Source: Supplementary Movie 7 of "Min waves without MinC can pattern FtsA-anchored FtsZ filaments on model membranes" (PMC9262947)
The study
The authors combine two sets of E. coli division proteins outside cells, the Min proteins and FtsZ with its membrane anchor FtsA, and test how they affect each other on model membranes, with and without MinC. FtsA, MinD and MinE are made from one DNA template in a cell-free expression system (PURE); purified fluorescent proteins, ATP and GTP are then added.

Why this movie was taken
It belongs to the closed-compartment tests. The pre-run reaction is enclosed in water-in-oil droplets bounded by a lipid monolayer; there are no cells. These droplets are over 20 µm across, larger than in the other droplet movies. After a title card, two droplets play side by side. Left, labelled eGFP-MinC: MinC present (0.5 µM), green reports MinC. Right, labelled eGFP-MinD: no MinC, green reports MinD (100 nM tracer). In both, magenta is FtsZ-A647 (3 µM). Confocal time-lapse at 37 °C; scale bars 10 µm. The frame interval is not stated.

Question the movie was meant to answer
Where are the Min and FtsZ signals in large droplets, what form do they take, do they change over time, and do the droplets with and without MinC differ?

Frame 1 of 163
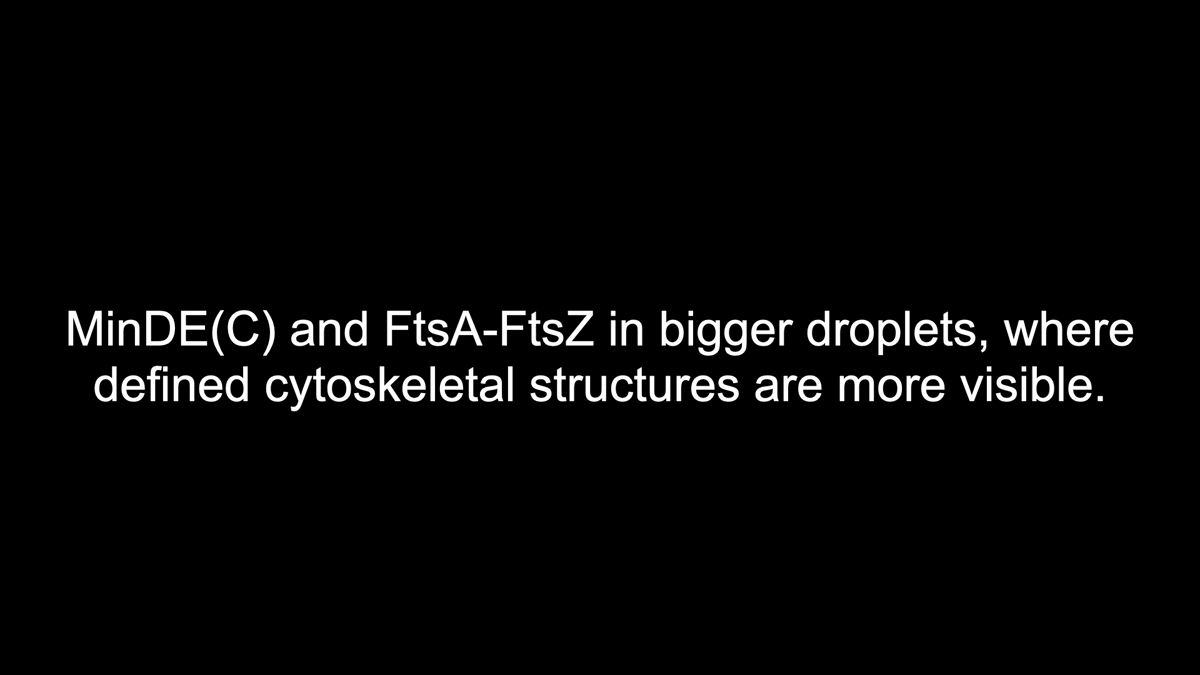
The system is a minimal version of the E. coli division-site machinery, sealed in water-in-oil droplets whose lipid monolayer stands in for the inner membrane. FtsZ, a tubulin relative, polymerises with GTP into treadmilling filaments, and FtsA tethers them to lipid through its amphipathic helix. MinD binds membrane when loaded with ATP; MinE stimulates its ATPase and releases it, and this cycle of attachment and detachment is known to produce travelling waves or pole-to-pole oscillations. MinC rides on membrane-bound MinD and antagonises FtsZ assembly, so in cells FtsZ is kept away from the poles, where MinC spends most time.

The comparison asks whether moving Min proteins reorganise FtsA-anchored FtsZ in a closed space, and whether that needs MinC. eGFP-MinC will report MinD only indirectly, by its recruitment, whereas the eGFP-MinD tracer in the droplet lacking MinC reports MinD itself. Droplets over 20 µm across give filaments more membrane to spread on, and probably room for Min patterns unlike those in a small cell.

No droplet is visible yet: this is the title card, which says only that defined cytoskeletal structures are easier to see in bigger droplets. The state of both protein systems therefore remains unknown.

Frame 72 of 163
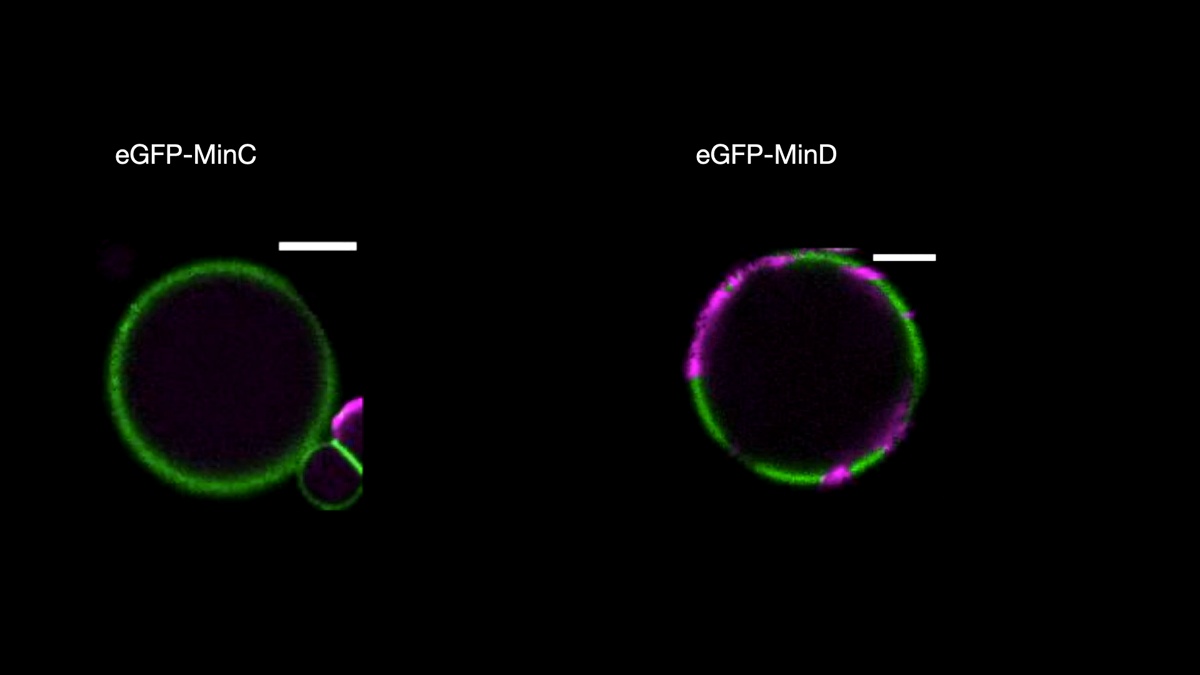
Both protein systems are membrane-bound in these first droplet views, and without MinC they divide the monolayer between them. eGFP-MinD fills arcs of the rim, while FtsZ, presumably held by FtsA, occupies the patches between, with little overlap and a dark lumen. Since no MinC is there to antagonise FtsZ, this segregation needs another cause: probably MinD and FtsA-FtsZ compete for lipid, or crowd each other out. The patchy, uneven FtsZ stretches suggest filament bundles or networks cut in cross-section.

With MinC, the large droplet carries eGFP-MinC around its whole rim, so membrane-bound MinD is probably recruiting it everywhere, and FtsZ is only faint in the lumen. Disassembly by MinC and exclusion by MinD could both keep FtsZ off. However, a neighbouring droplet in the same sample has a bright FtsZ cap, so MinC does not abolish membrane FtsZ everywhere; that droplet may be in a different Min phase or have a different composition. One time point cannot show whether either pattern moves.

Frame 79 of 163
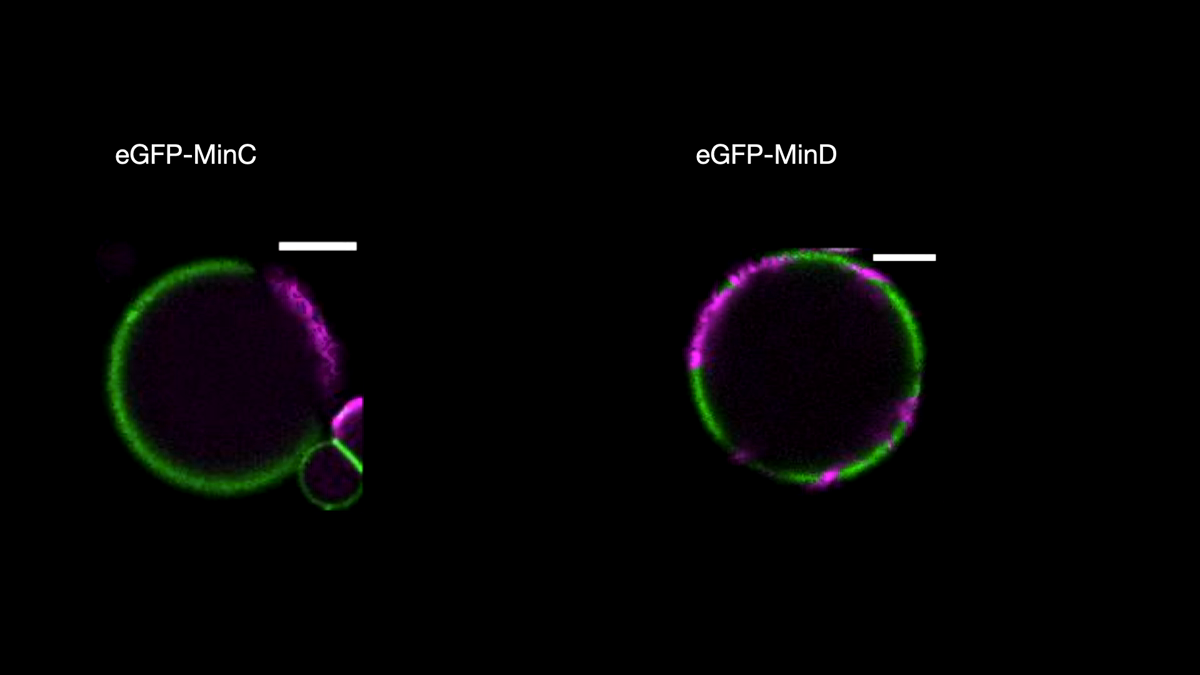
With MinC, the Min layer opens on the side near the neighbouring droplets, and FtsZ quickly assembles in the gap. eGFP-MinC, already thin there, detaches first; faint FtsZ spots follow, then brighten and join into a filamentous mesh as the gap widens at both ends. MinE probably triggered ATP hydrolysis by MinD, releasing MinD with its MinC and letting luminal FtsZ polymerise on FtsA. A dark margin of a few micrometres still separates the upper MinC edge from FtsZ, so FtsZ probably lags the retreating Min edge. The continuous MinC rim I described was therefore a passing phase, and FtsZ was suppressed reversibly. The neighbouring droplet's FtsZ cap persists, so whether it cycles too remains unclear.

Without MinC, the largest FtsZ patch mostly persists, but MinD invades the lower right-hand one: a short eGFP-MinD segment appears inside it while MinD advances from below, leaving a weak FtsZ haze on the luminal side of the new MinD. Displacement off the lipid, with FtsZ still nearby, would explain this without any MinC. In a gap between two MinD arcs at the lower left, a small FtsZ spot forms. MinD and FtsZ thus exchange membrane here too, though the patches are never all replaced at once.

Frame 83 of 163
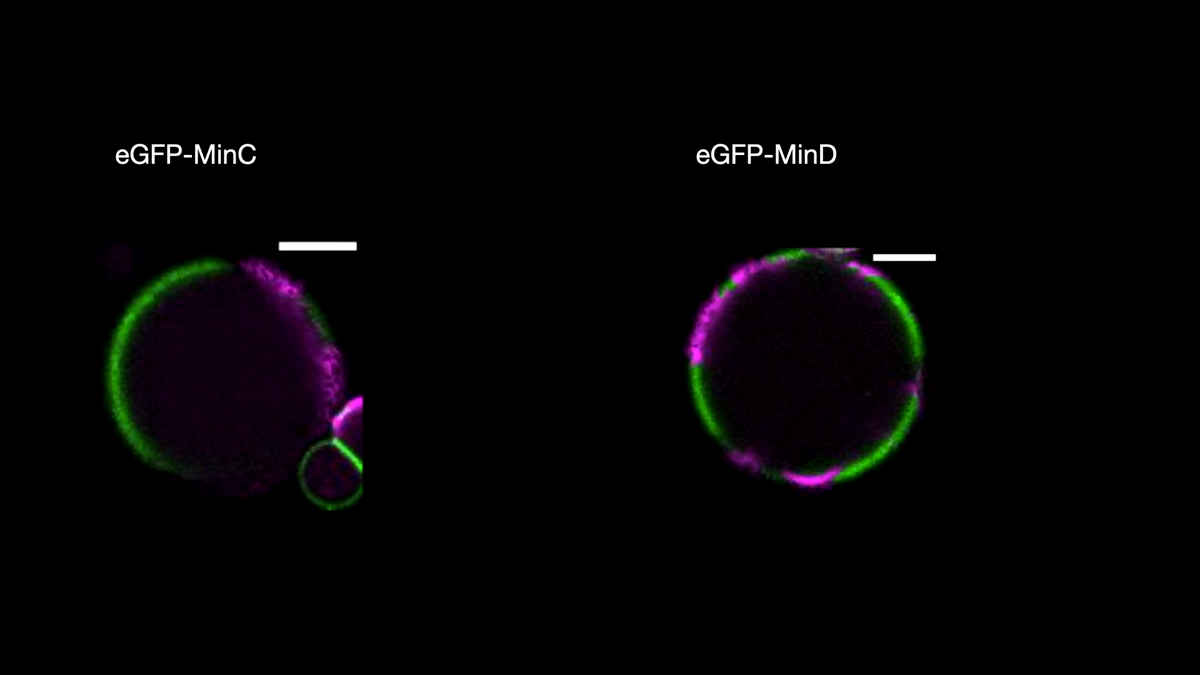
With MinC, the Min layer is behaving like a travelling wave, and FtsZ becomes a band between the old layer's retreating edge and a new layer. eGFP-MinC's upper edge recedes steadily with the FtsZ mesh close behind. Its lower arc thins, then is almost gone between successive images, with only faint FtsZ spots there so far, so Min release again precedes FtsZ assembly. Meanwhile eGFP-MinC returns in the middle of the FtsZ zone, probably as MinD rebinds ATP and membrane. The mesh breaks there while a diffuse luminal haze, already forming over the dense mesh, strengthens. The haze could be FtsZ displaced from lipid or filaments projecting into the lumen. Elsewhere the mesh shows small loops, probably curved or bundled filaments.

Without MinC, exchange also continues: the bottom FtsZ patch lengthens where eGFP-MinD withdraws, while the patch toward the right shrinks as MinD advances into it. FtsZ haze again lies luminal to that advancing MinD before thinning, so displacement into the lumen does not need MinC. The large upper-left patch mostly persists, though MinD holds a short wedge within it. MinC is therefore not required for Min to displace FtsZ, though turnover stays more local here.

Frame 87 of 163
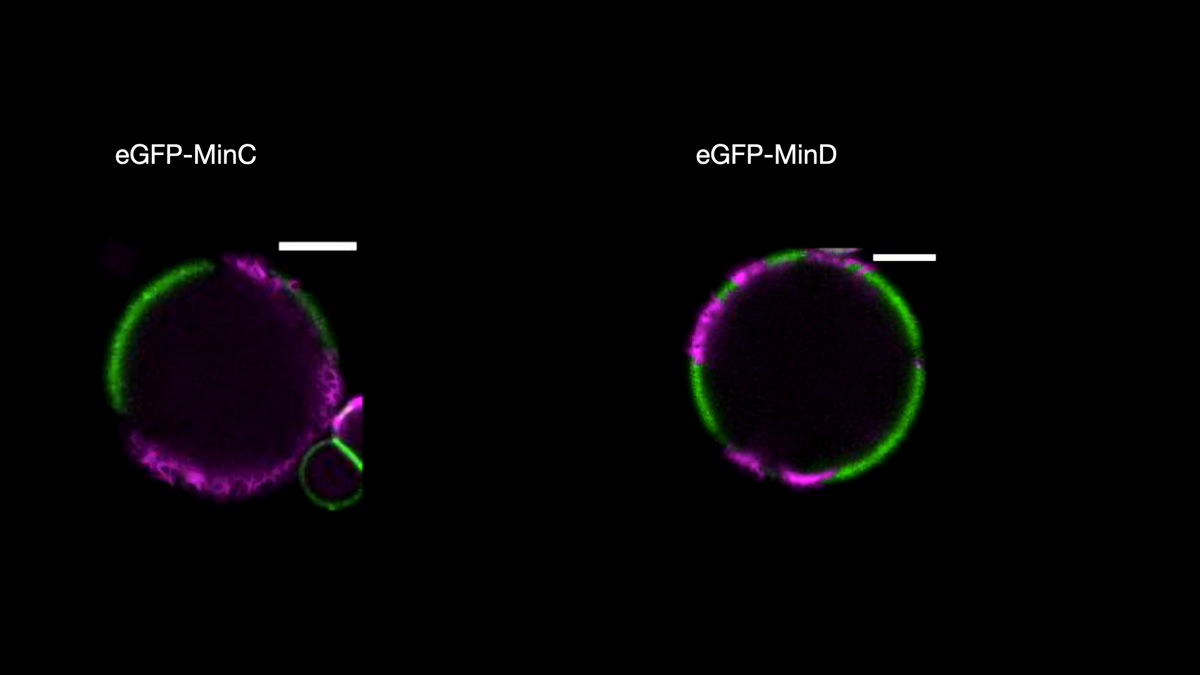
With MinC, FtsZ rapidly rebuilds on the lower membrane once the Min layer lets go. That arc was nearly bare, then gained a thin mesh along its whole length by the next image, which is now denser and brightest near the retreating Min edge. Near-simultaneous appearance favours recruitment and polymerisation from the luminal pool over filaments creeping in from the existing patch. The old eGFP-MinC layer shrinks fastest at its lower end, still separated from FtsZ by a dark margin of about 4 µm.

The new eGFP-MinC layer meanwhile lengthens, mainly upward. The upper FtsZ patch is eroded from behind while its front follows the receding old layer, so it shortens and shifts as a travelling band. The haze beside the new layer fades, suggesting luminal FtsZ disperses, probably for reuse elsewhere.

Without MinC, MinD nearly closes over the right-hand FtsZ patch, and its wedge inside the large upper-left patch widens, so that FtsZ now forms two patches. FtsZ fills in weakly at the top, and the second lower-left patch enlarges in the gap between MinD arcs. Changes remain smaller than with MinC.

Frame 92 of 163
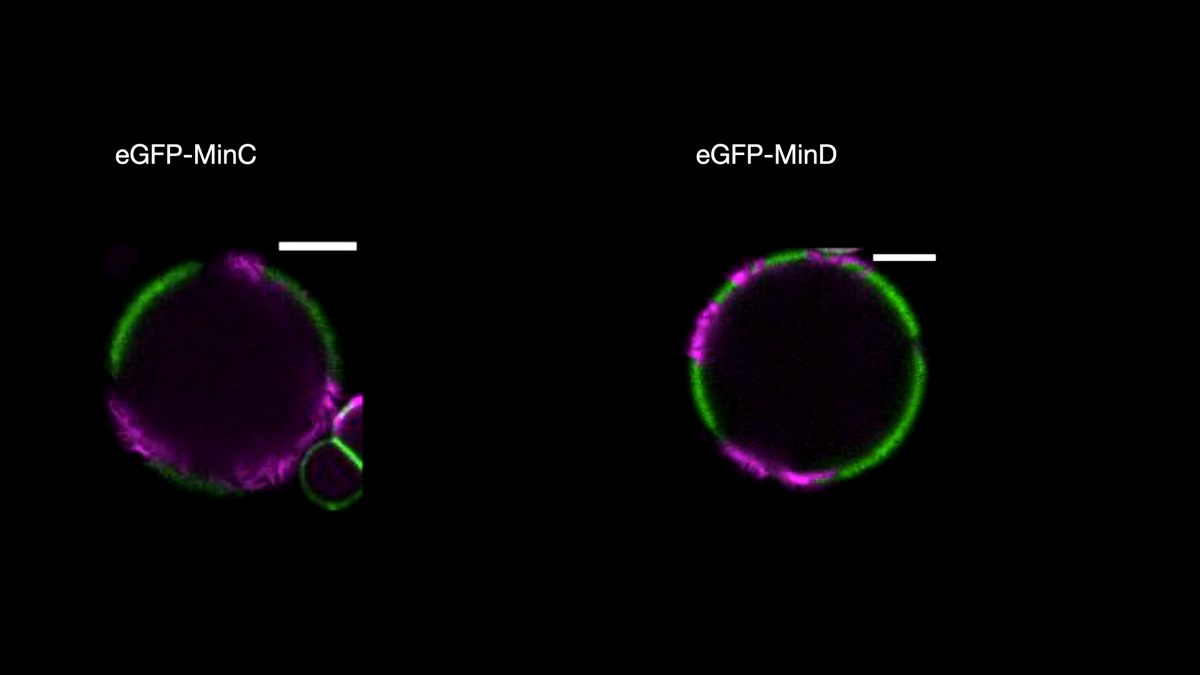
With MinC, Min proteins rebind a second stretch of FtsZ-covered membrane, so the droplet now has two growing Min layers besides the shrinking old one. A faint eGFP-MinC arc appears within the lower mesh and lengthens, splitting FtsZ into a left patch and one beside the neighbouring droplets. It arises where FtsZ had been dense, so an established mesh does not prevent MinD rebinding. FtsZ again becomes hazy on the luminal side of the new arc, which supports displacement or disassembly by arriving MinD-MinC.

The left FtsZ patch advances as the old Min layer retreats, keeping a narrow dark margin, while the right-hand Min layer lengthens at both ends and leaves only a short FtsZ patch at the top. Several Min zones therefore reshape FtsZ at once, rather than one wave circling the rim.

Without MinC, MinD gains ground at the upper left and nearly closes over the right-hand FtsZ remnant, while the two bottom FtsZ patches join. Exchange remains local.

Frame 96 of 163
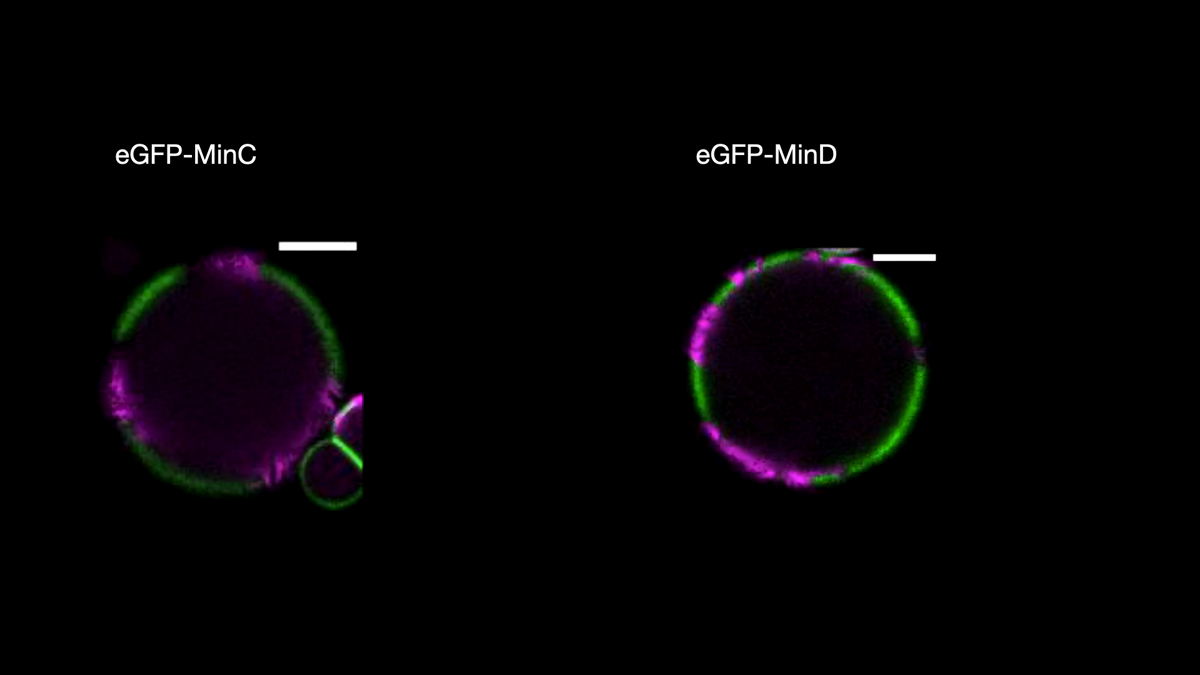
With MinC, two FtsZ bands now close in on the old Min layer from both sides, each probably building at its front and being dismantled at its rear. The old eGFP-MinC arc shortens at both ends, from about 20 to 13 µm, and the left and top FtsZ patches shift after it, still behind dark margins. The lower Min layer grows in both directions, while the right-hand layer extends upward. FtsZ lingers as haze behind the left patch, favouring turnover over a mesh sliding intact. Near the neighbouring droplets, Min layers squeeze FtsZ from both sides, leaving short, bundle-like fragments. The lower layer is still brightening, probably as MinD-MinC accumulates, but the middle of the right-hand one has levelled off at little more than half the old layer's brightness. New layers may therefore settle at a lower MinC density; bleaching could add to this.

Without MinC, the lower FtsZ patch also shifts: it extends leftward and up as MinD withdraws, while MinD takes over its opposite end. The right-hand gap I described as nearly closed is reopening, with weak FtsZ returning. MinD thus can move FtsZ directionally without MinC, though the large left patch stays put.

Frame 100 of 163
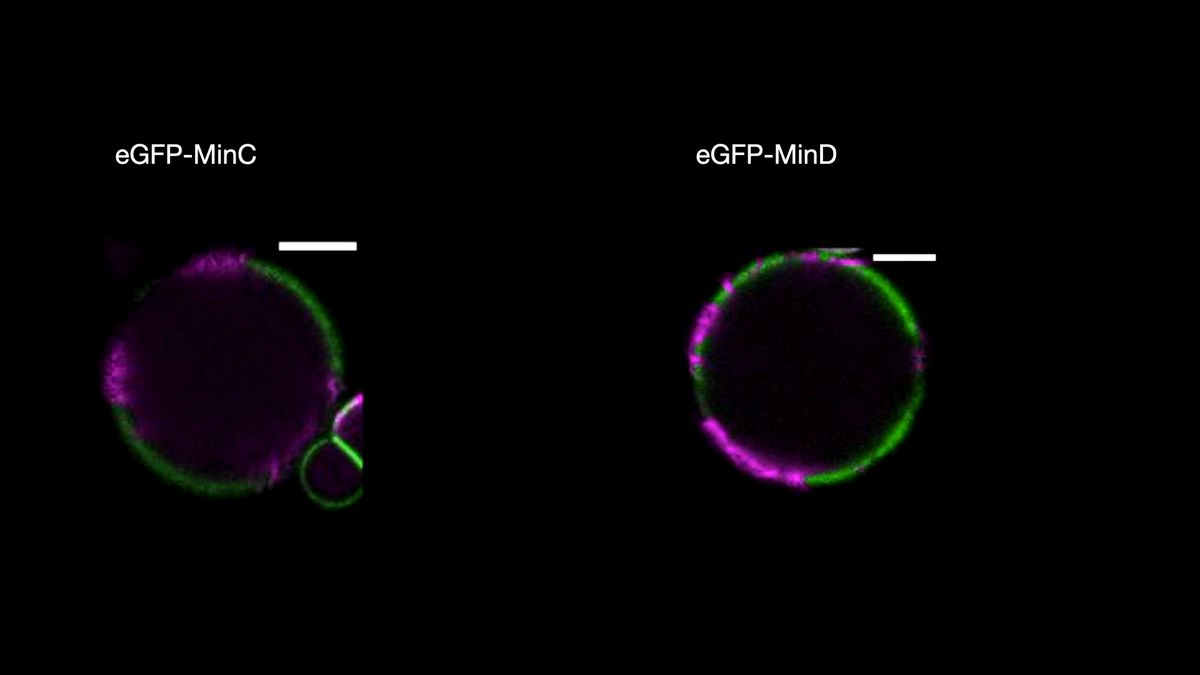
With MinC, the old Min layer ends in a rapid collapse. Its eGFP-MinC arc first keeps shortening from both ends, to about 9 µm, then fades almost completely along its length by the next image, faster than steady retreat of the edges would predict. Two release fronts may have converged: in models of reconstituted Min waves, MinE accumulates at the trailing edge and makes MinD loss abrupt there (PMC3854456), so a short remnant may carry enough MinE to detach its MinD and MinC together. The longer lower arc was lost just as abruptly earlier, however, so convergence cannot be required. MinE is unlabelled, so this is inference. The vacated membrane is still largely bare of FtsZ, which again points to delayed FtsZ assembly.

The flanking FtsZ patches keep moving toward the gap as newer Min layers brighten and advance behind them. FtsZ near the neighbouring droplets weakens to small fragments.

Without MinC, MinD thins between the two left-hand FtsZ patches and below the right-hand gap, where FtsZ remains sparse. MinD advances at the lower patch's rightward end, but no whole Min zone collapses.

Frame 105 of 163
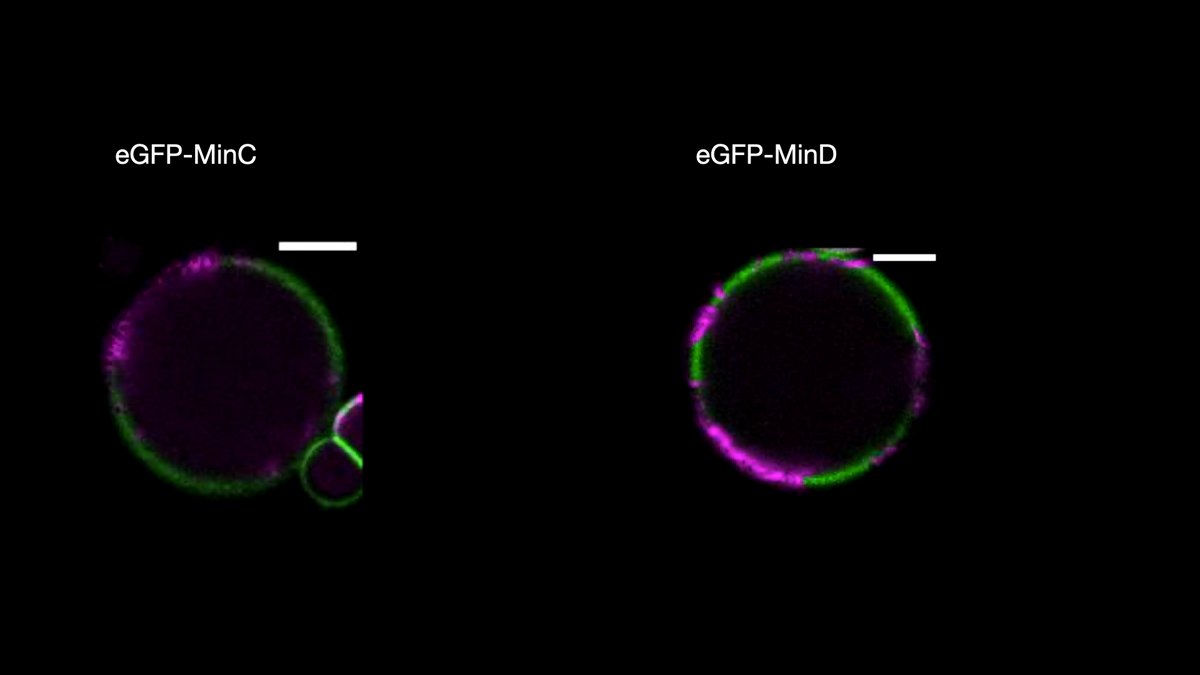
With MinC, the last of the old Min layer is gone and FtsZ assembles on the membrane it left, joining the two converging bands into one zone. A thin FtsZ layer appears across the gap soon after eGFP-MinC disappears, again consistent with delayed recruitment from the lumen. The newer Min layers take over the rear of both bands, and FtsZ near the neighbouring droplets fades to traces, so Min now covers most of the rim. At the advancing Min edges, faint eGFP-MinC overlaps weak FtsZ instead of leaving a dark margin: MinD-MinC probably binds among filaments still being removed, whereas at a retreating edge FtsZ has yet to assemble.

Without MinC, MinD release widens the right-hand gap downward, and thin, fragmentary FtsZ follows. On the left, MinD strengthens and displaces the lower end of the upper FtsZ patch, so that patch is less fixed than I described. Min-driven exchange therefore continues without MinC, while the large lower patch persists.

